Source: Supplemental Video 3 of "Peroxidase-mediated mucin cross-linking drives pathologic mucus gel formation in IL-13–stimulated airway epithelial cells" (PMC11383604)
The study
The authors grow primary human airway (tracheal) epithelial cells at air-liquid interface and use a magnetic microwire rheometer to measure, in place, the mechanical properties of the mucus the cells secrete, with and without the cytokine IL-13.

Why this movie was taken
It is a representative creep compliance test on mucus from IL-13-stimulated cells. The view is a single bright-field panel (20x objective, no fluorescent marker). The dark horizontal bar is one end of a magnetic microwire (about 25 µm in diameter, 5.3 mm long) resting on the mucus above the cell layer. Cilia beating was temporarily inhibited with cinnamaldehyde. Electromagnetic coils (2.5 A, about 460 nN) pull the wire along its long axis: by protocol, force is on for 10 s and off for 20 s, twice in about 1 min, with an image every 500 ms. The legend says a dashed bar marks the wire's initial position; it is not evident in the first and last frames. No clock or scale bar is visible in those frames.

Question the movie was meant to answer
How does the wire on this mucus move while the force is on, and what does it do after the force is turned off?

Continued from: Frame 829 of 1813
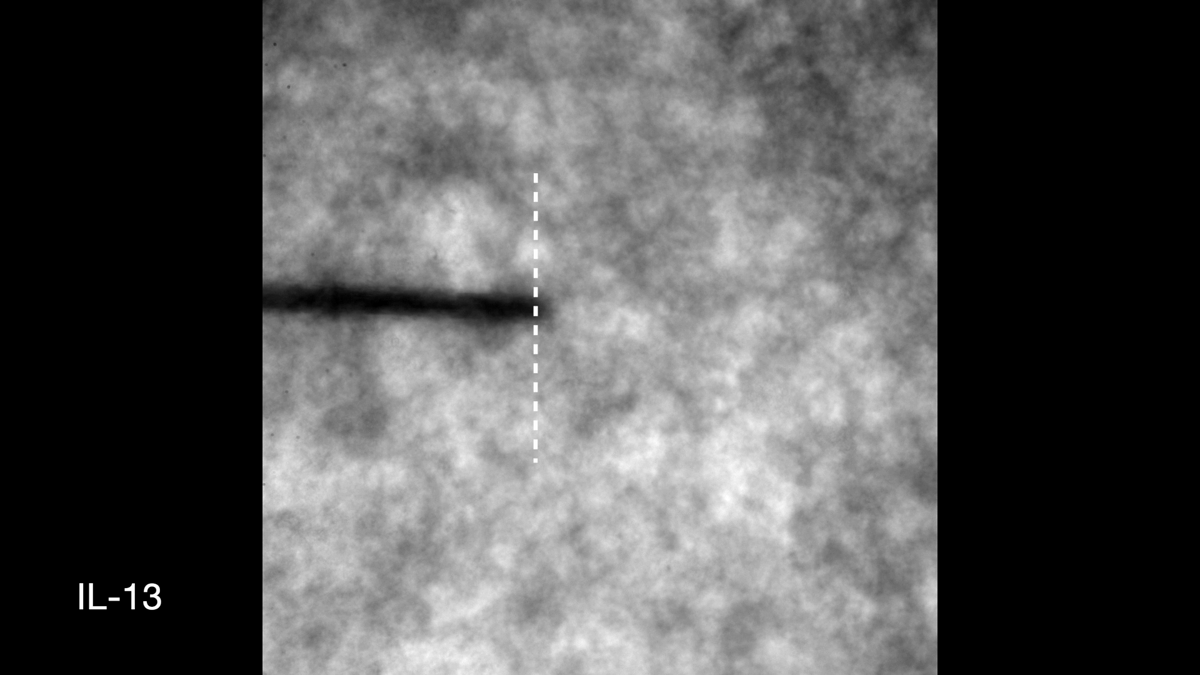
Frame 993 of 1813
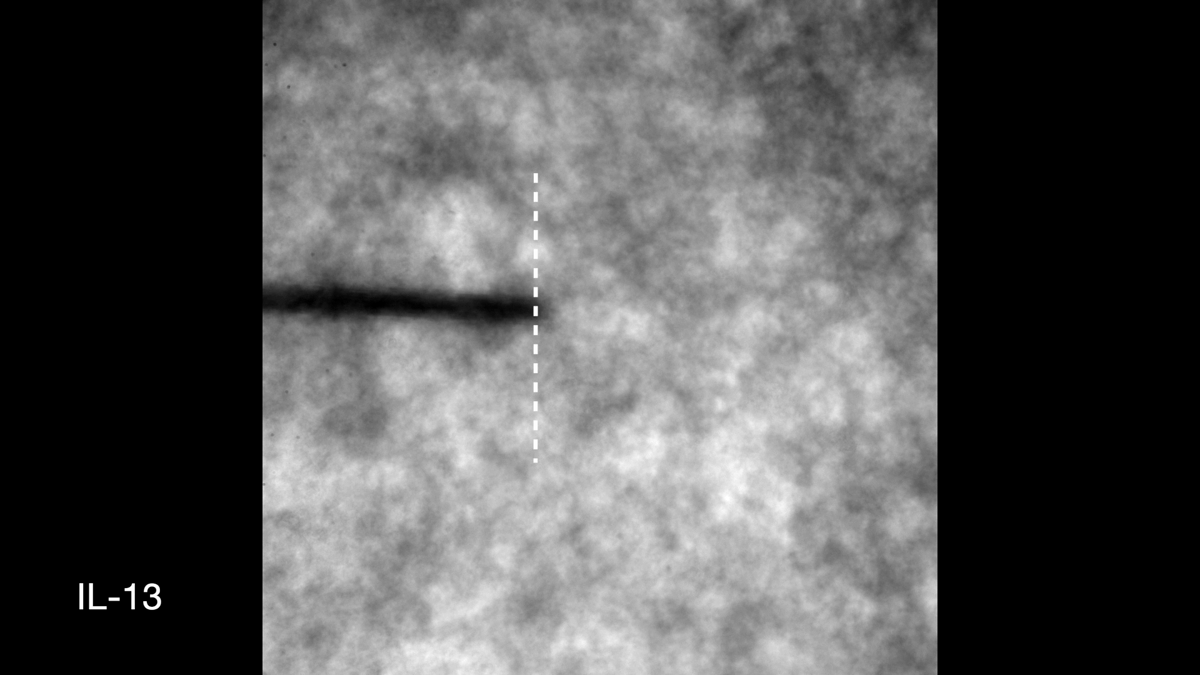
The mucus is still recoiling, ever more slowly. Over about 5.5 s the tip drifts back by a further 1 to 3 µm, and its slight sideways displacement shrinks along with it, while the cell-layer texture stays in register. The fast recovery came within about 2 s of release; this is the long, slow tail of the response.

About 8 s into the rest, the tip lies only about 1 to 2 µm past its start, so most of the roughly 10 to 14 µm advance has been returned. That includes much of the late creep that could have passed for permanent flow. The mucin network is probably still unwinding delayed elastic strain: with little stretch left it pulls only weakly, against fluid drag and chain friction. Chains that slid, mucin contacts that re-formed, or slip along the wire could account for at most the small remainder. The motion is backward along the line of the pull and fading, so renewed ciliary transport is an unlikely cause. About 12 s of rest should remain.

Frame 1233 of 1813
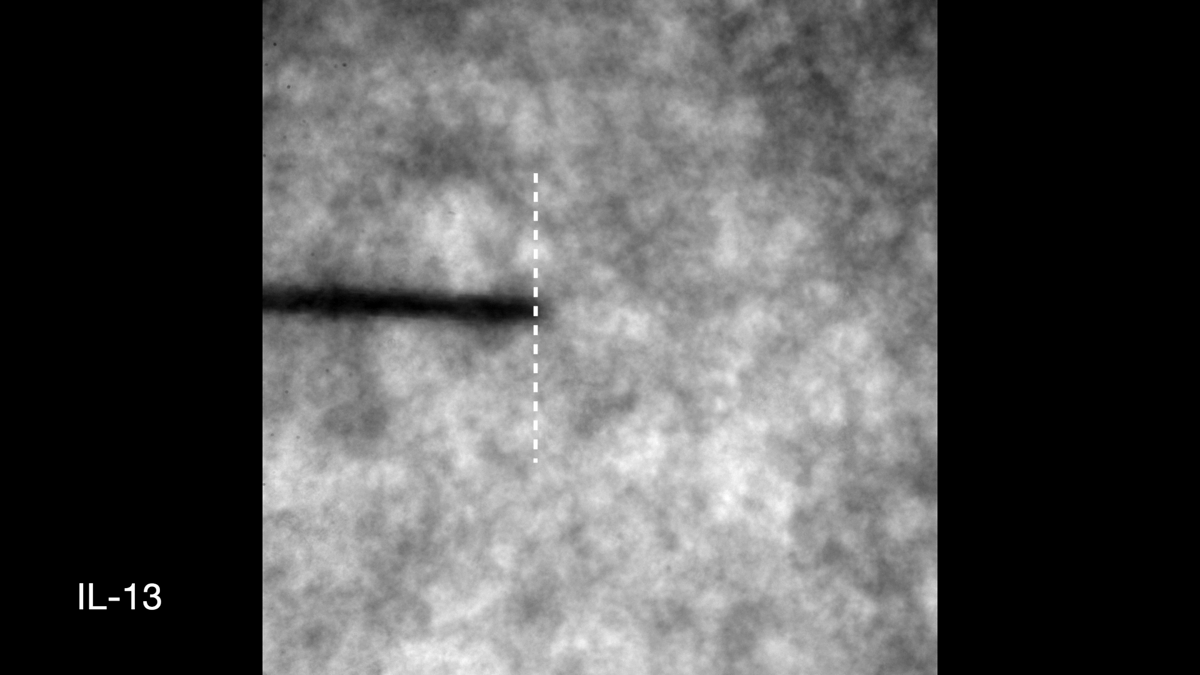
The IL-13 mucus is still creeping back. Over another 8 s the wire tip returns about 0.5 to 1.5 µm more, at only about 0.1 to 0.2 µm/s, while the cell-layer texture stays in register. About 15 to 16 s have now passed since release, longer than the pull itself, and the mucin network is still giving up stored strain.

The tip now sits less than about 0.5 µm from where it began. The overhang still seen beyond the line is essentially the blurred edge that was there before the pull. So slow a return means that part of the strain was held by modes that take ten seconds or more to relax, probably long mucin chains moving past their neighbors and fluid seeping back through the mesh. Little room is left for permanent flow or slip along the wire. The absence of drift in any other direction also fits cilia still being inhibited. About 4 s of rest should remain.

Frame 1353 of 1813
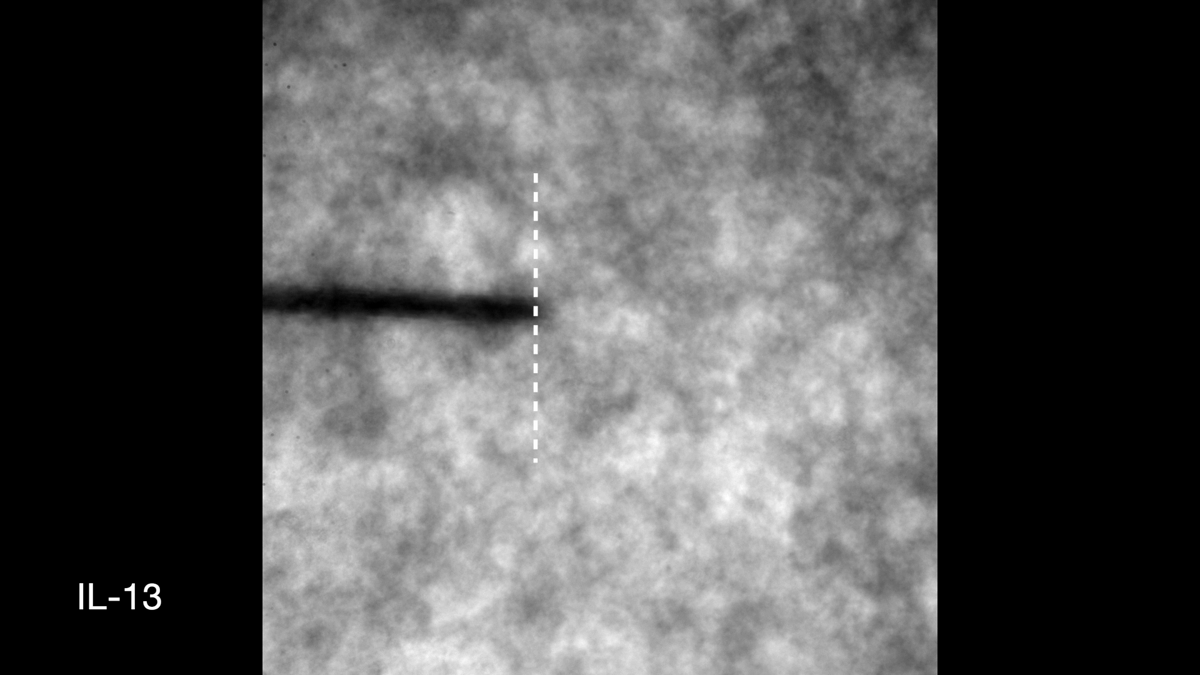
The IL-13 mucus has brought the wire back almost exactly to where it began. Over the last 4 s or so the tip returns a final few tenths of a µm, and it now lies within about 0.3 µm of its start, so recovery along the wire is about 98% or more of the advance. A similar few tenths of a µm of sideways offset remains, still shrinking. About 19.5 s have passed since release, with no sign yet of the second pull.

Nearly all the strain, including the slow late creep, was therefore stored elastically rather than lost to flow. Full recovery is what a viscoelastic solid does; a viscoelastic liquid would return only partway. In a related microwire study of intestinal cultures, mucus extracted from its cells behaved as such a liquid, and the authors suspected that tethering to the cells matters [PMC11078553]. Here too the network is probably anchored beneath the wire, though nothing in view shows it. Slid chains, re-formed contacts or slip left no clear trace of this pull.

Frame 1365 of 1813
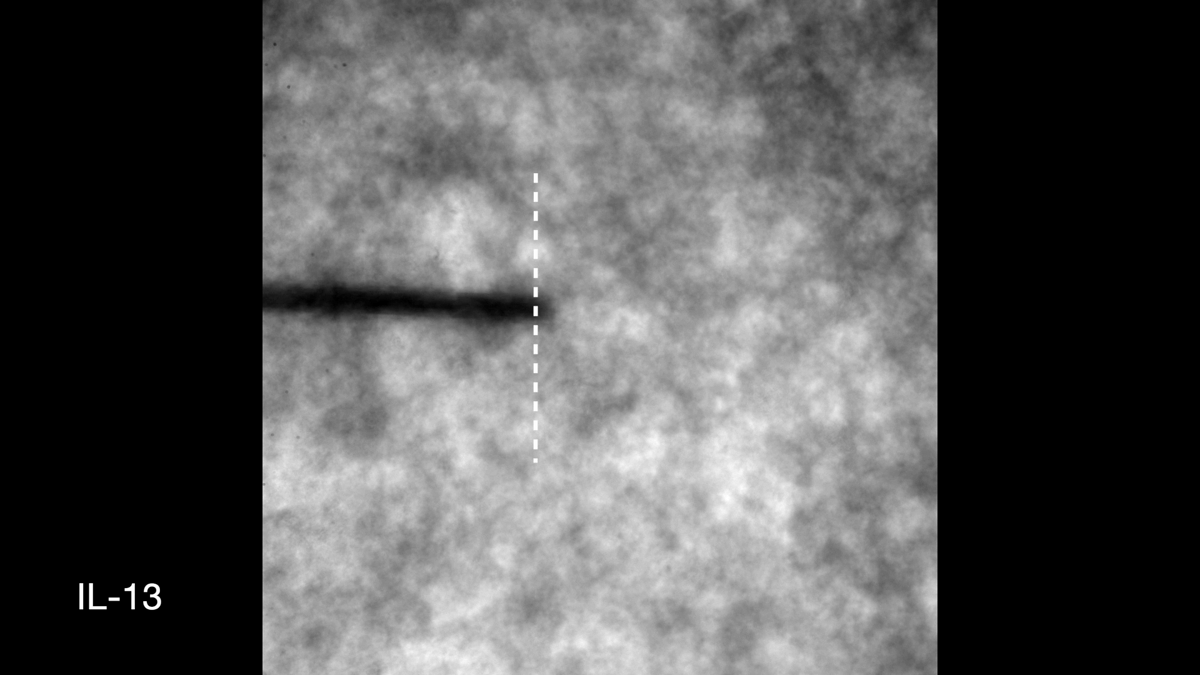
The IL-13 mucus is yielding again: the second pull has most likely just begun. Within one image interval the wire tip jumps forward by roughly 3 to 6.5 µm, depending on which part of its blurred edge is followed, while the cell-layer texture stays put. The wire also shifts sideways by nearly 2 µm, as at the first onset, which fits a pull a little off its axis. The step comes about 20 s after release and 30 s after the first onset, matching the protocol.

Followed at the same edge, the prompt step is within about 10% of the first one. The mucin network has therefore probably kept its short-term stiffness, and its grip on the wire has not obviously loosened. Because the wire had returned to its start before this pull, the two responses begin from nearly the same place and can be compared directly. Their likeness fits a network whose load-bearing entanglements and crosslinks came through the first pull intact.

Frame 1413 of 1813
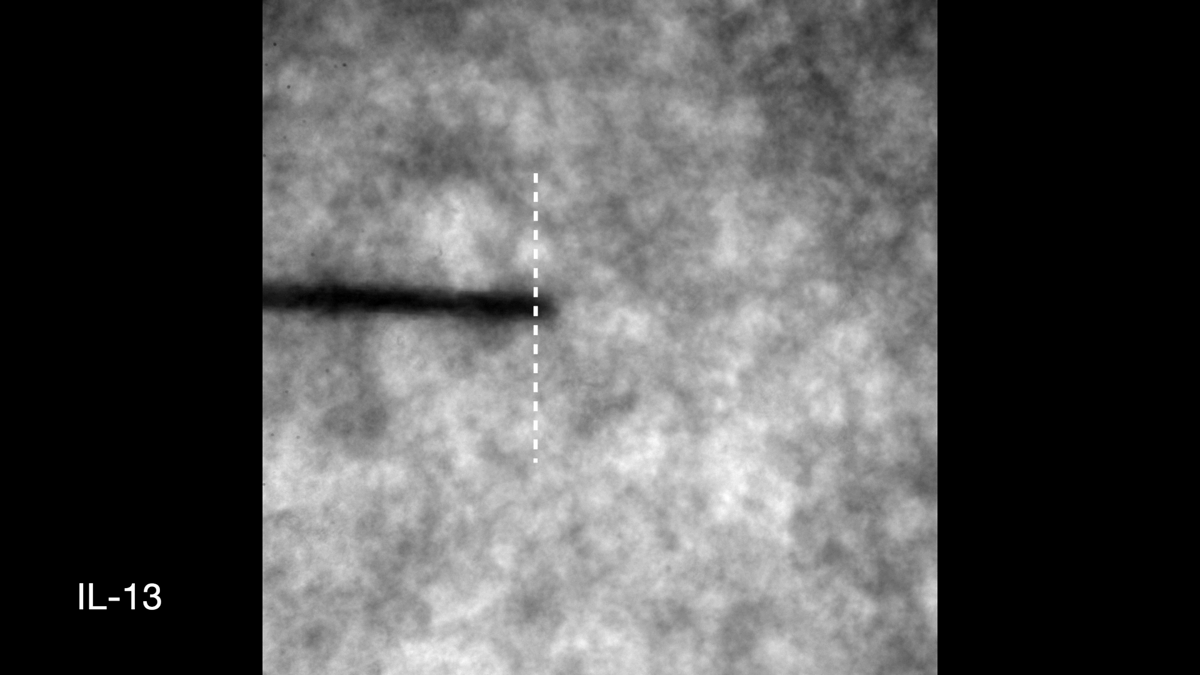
The IL-13 mucus is creeping again under the second pull, which is probably still on. After its quick jump, the gel lets the wire tip advance about 3.5 µm more over roughly 1.6 s, with no slip backward. The cell-layer texture stays in register, so the epithelium beneath is not visibly dragged along.

This repeats the first pull, where a similar step was followed by a little over 3 µm of creep over about the same time. Delayed stretching of the mucin network, slowed by fluid drag and sliding chains, probably accounts for most of it, since nearly all the earlier creep reversed during the rest. The similarity argues against marked softening or a loosened grip. Whether this creep is also recoverable has to wait for the second release.

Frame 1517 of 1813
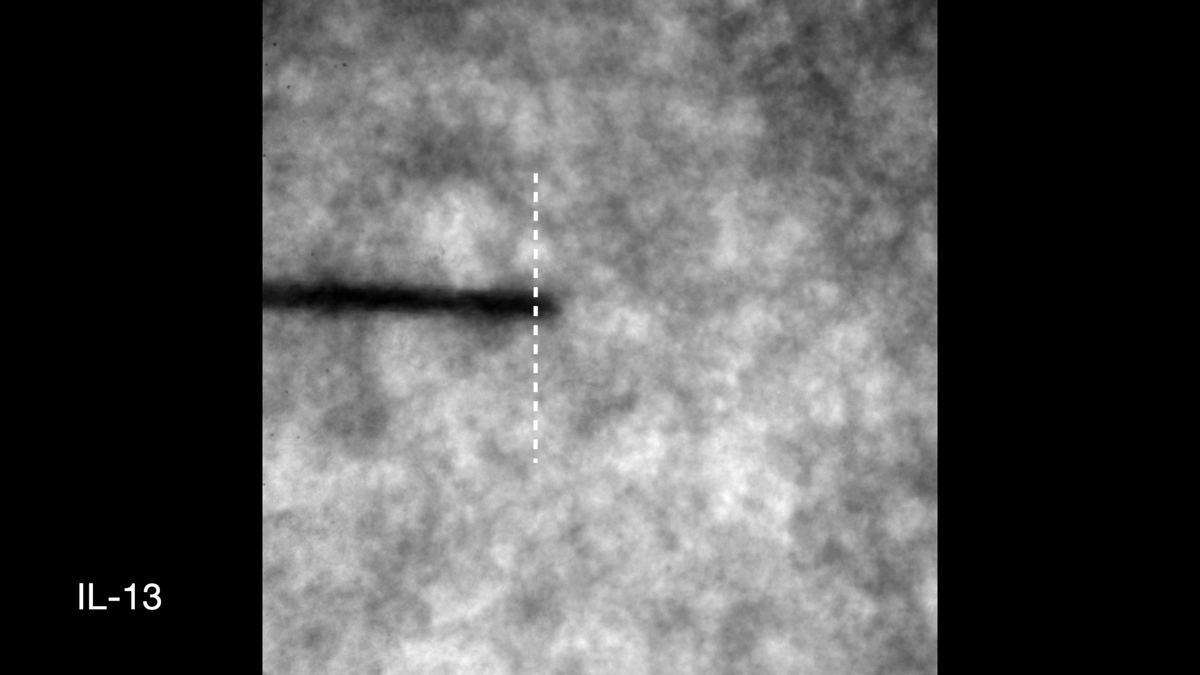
The IL-13 mucus is again resisting the pull more strongly as it stretches: its creep has slowed but not stopped. The wire tip gains nearly 3 µm over roughly 3.5 s, about 0.8 µm/s, against about 3.5 µm in the preceding 1.6 s, and never slips back. About 5 s have passed since the second onset, so the force is probably still on.

The first pull slowed to the same rate at the same stage. The mucin network has therefore probably kept its ability to take up load elastically as it stretches, and the earlier pull did not obviously break its load-bearing connections or free the wire to slide. The cell-layer texture still does not follow the wire, so the strain probably stays in the mucus. A small flow could be hidden in this slow advance, although the first cycle left almost none behind.

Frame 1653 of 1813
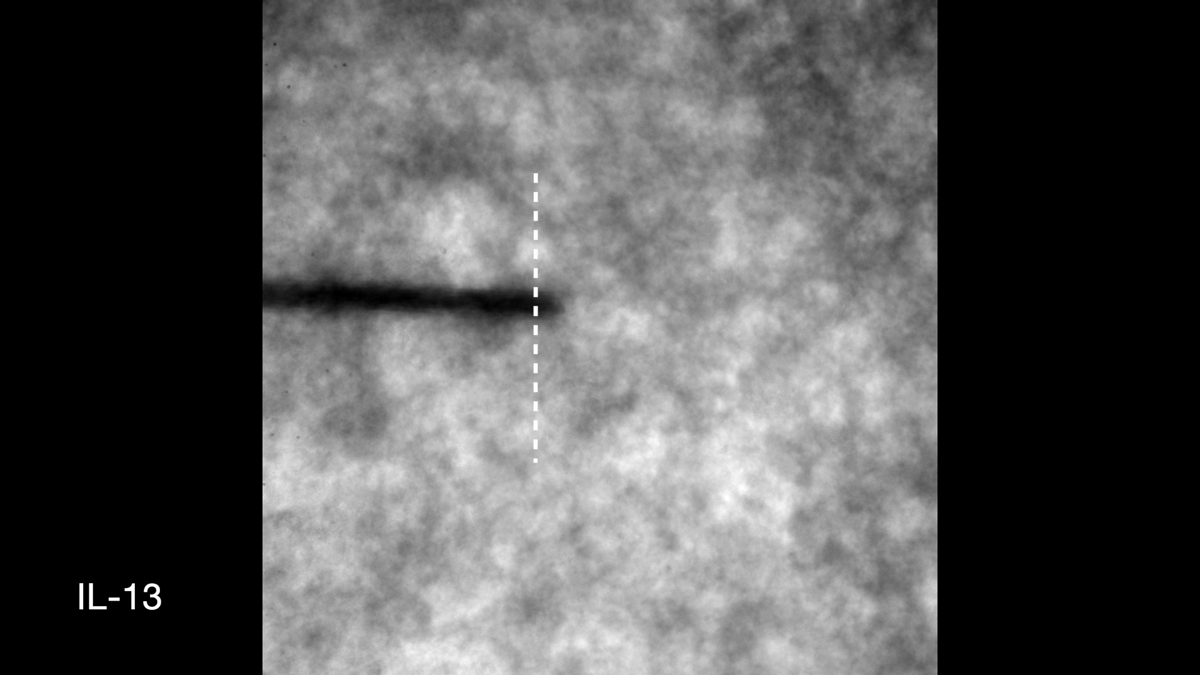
The IL-13 mucus keeps creeping slowly under the pull and, as before, reaches no plateau. Over roughly 4.5 s the wire tip gains about 2 µm, at 0.4 to 0.5 µm/s, without slipping back. The cell-layer texture stays put. Almost 10 s have passed since the second onset, so the force is probably still on but about to end.

The first pull crept at nearly the same rate at this stage. The total advance is now about 11 to 15 µm, only around 5% more than the first. The mucin network therefore probably still carries most of the load through stretched, entangled or crosslinked chains, with no sign of failing or releasing the wire. The slight excess could mean a little softening, a slightly stronger pull or strain the first rest had not quite cleared; it is too small to choose between them. Since such late creep almost all reversed after the first pull, it is probably mostly slow elastic stretch again.

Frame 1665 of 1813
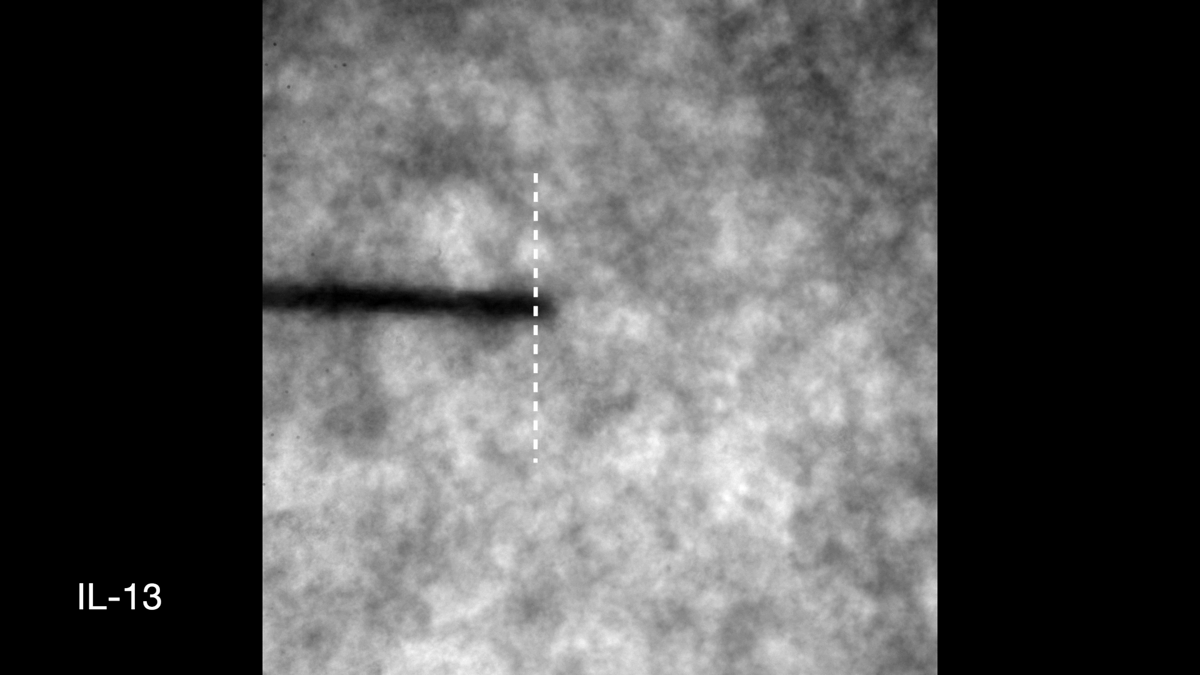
The IL-13 mucus is recoiling a second time: the coils have most likely just switched off, and the strained mucin network is pulling the wire back. Within one image interval the tip retreats roughly 5 to 6 µm toward the start line, with the same sideways shift seen at the other force changes, while the cell-layer texture stays put. The reversal comes about 10 s after the second onset, as programmed.

The snap matches the first recoil to within a few percent. The network therefore probably stored about as much prompt elastic strain as before, and two pulls have not obviously softened it or loosened its hold on the wire. The tip is still more than half of its advance past the start. After the first pull a remainder like this unwound almost completely, so it is probably mostly delayed elastic strain. Only about 5 s of movie remain, a quarter of the rest that recovery took before.

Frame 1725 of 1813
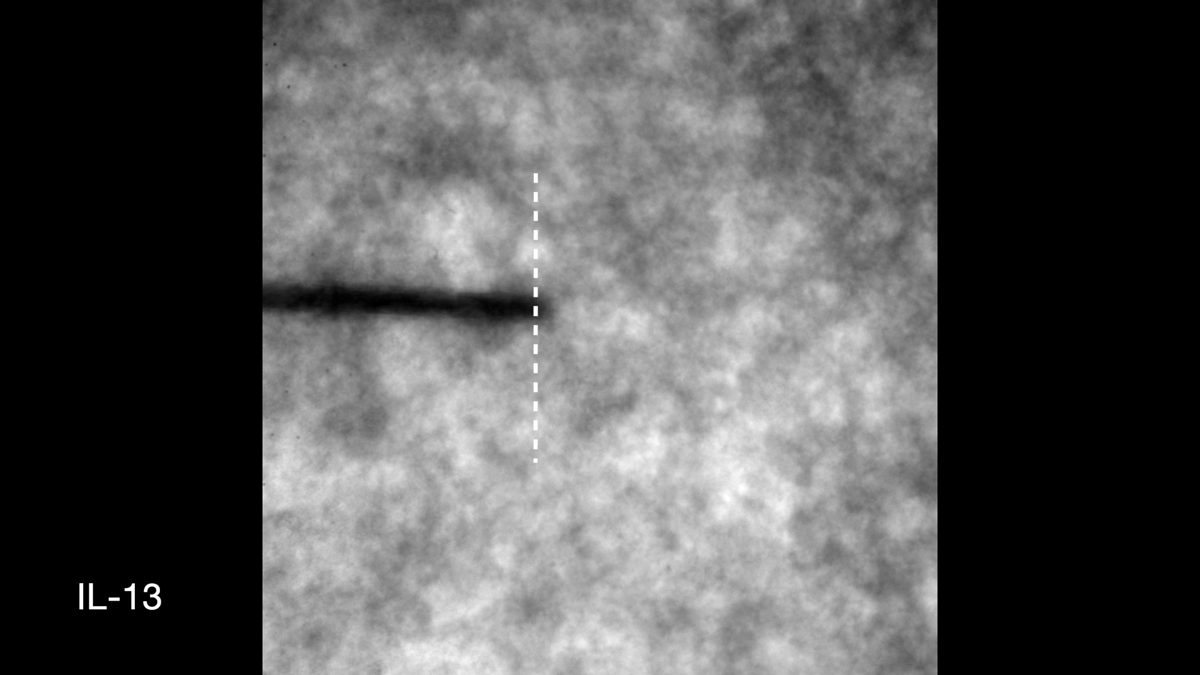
The mucus has passed from its second snap into slow recoil. Over about 2 s the wire tip returns about 3.5 µm more toward the start line, against 5 to 6 µm in the preceding half second, while the cell-layer texture stays put. The steps shrink from image to image.

The first release gave much the same return over the same time. The mucin network is therefore probably unwinding delayed elastic strain again, held back by fluid moving through the mesh, chain friction and drag on the wire. Its repetition suggests that two pulls left this slower response largely intact as well.

The tip remains about 2.5 to 5.5 µm past its start, slightly farther than at the same stage of the first recovery, as it was at the end of the pull. With only about 3 s of movie left, strain will almost certainly still be unwinding at the end, so any lasting displacement from the second pull will be hard to establish.

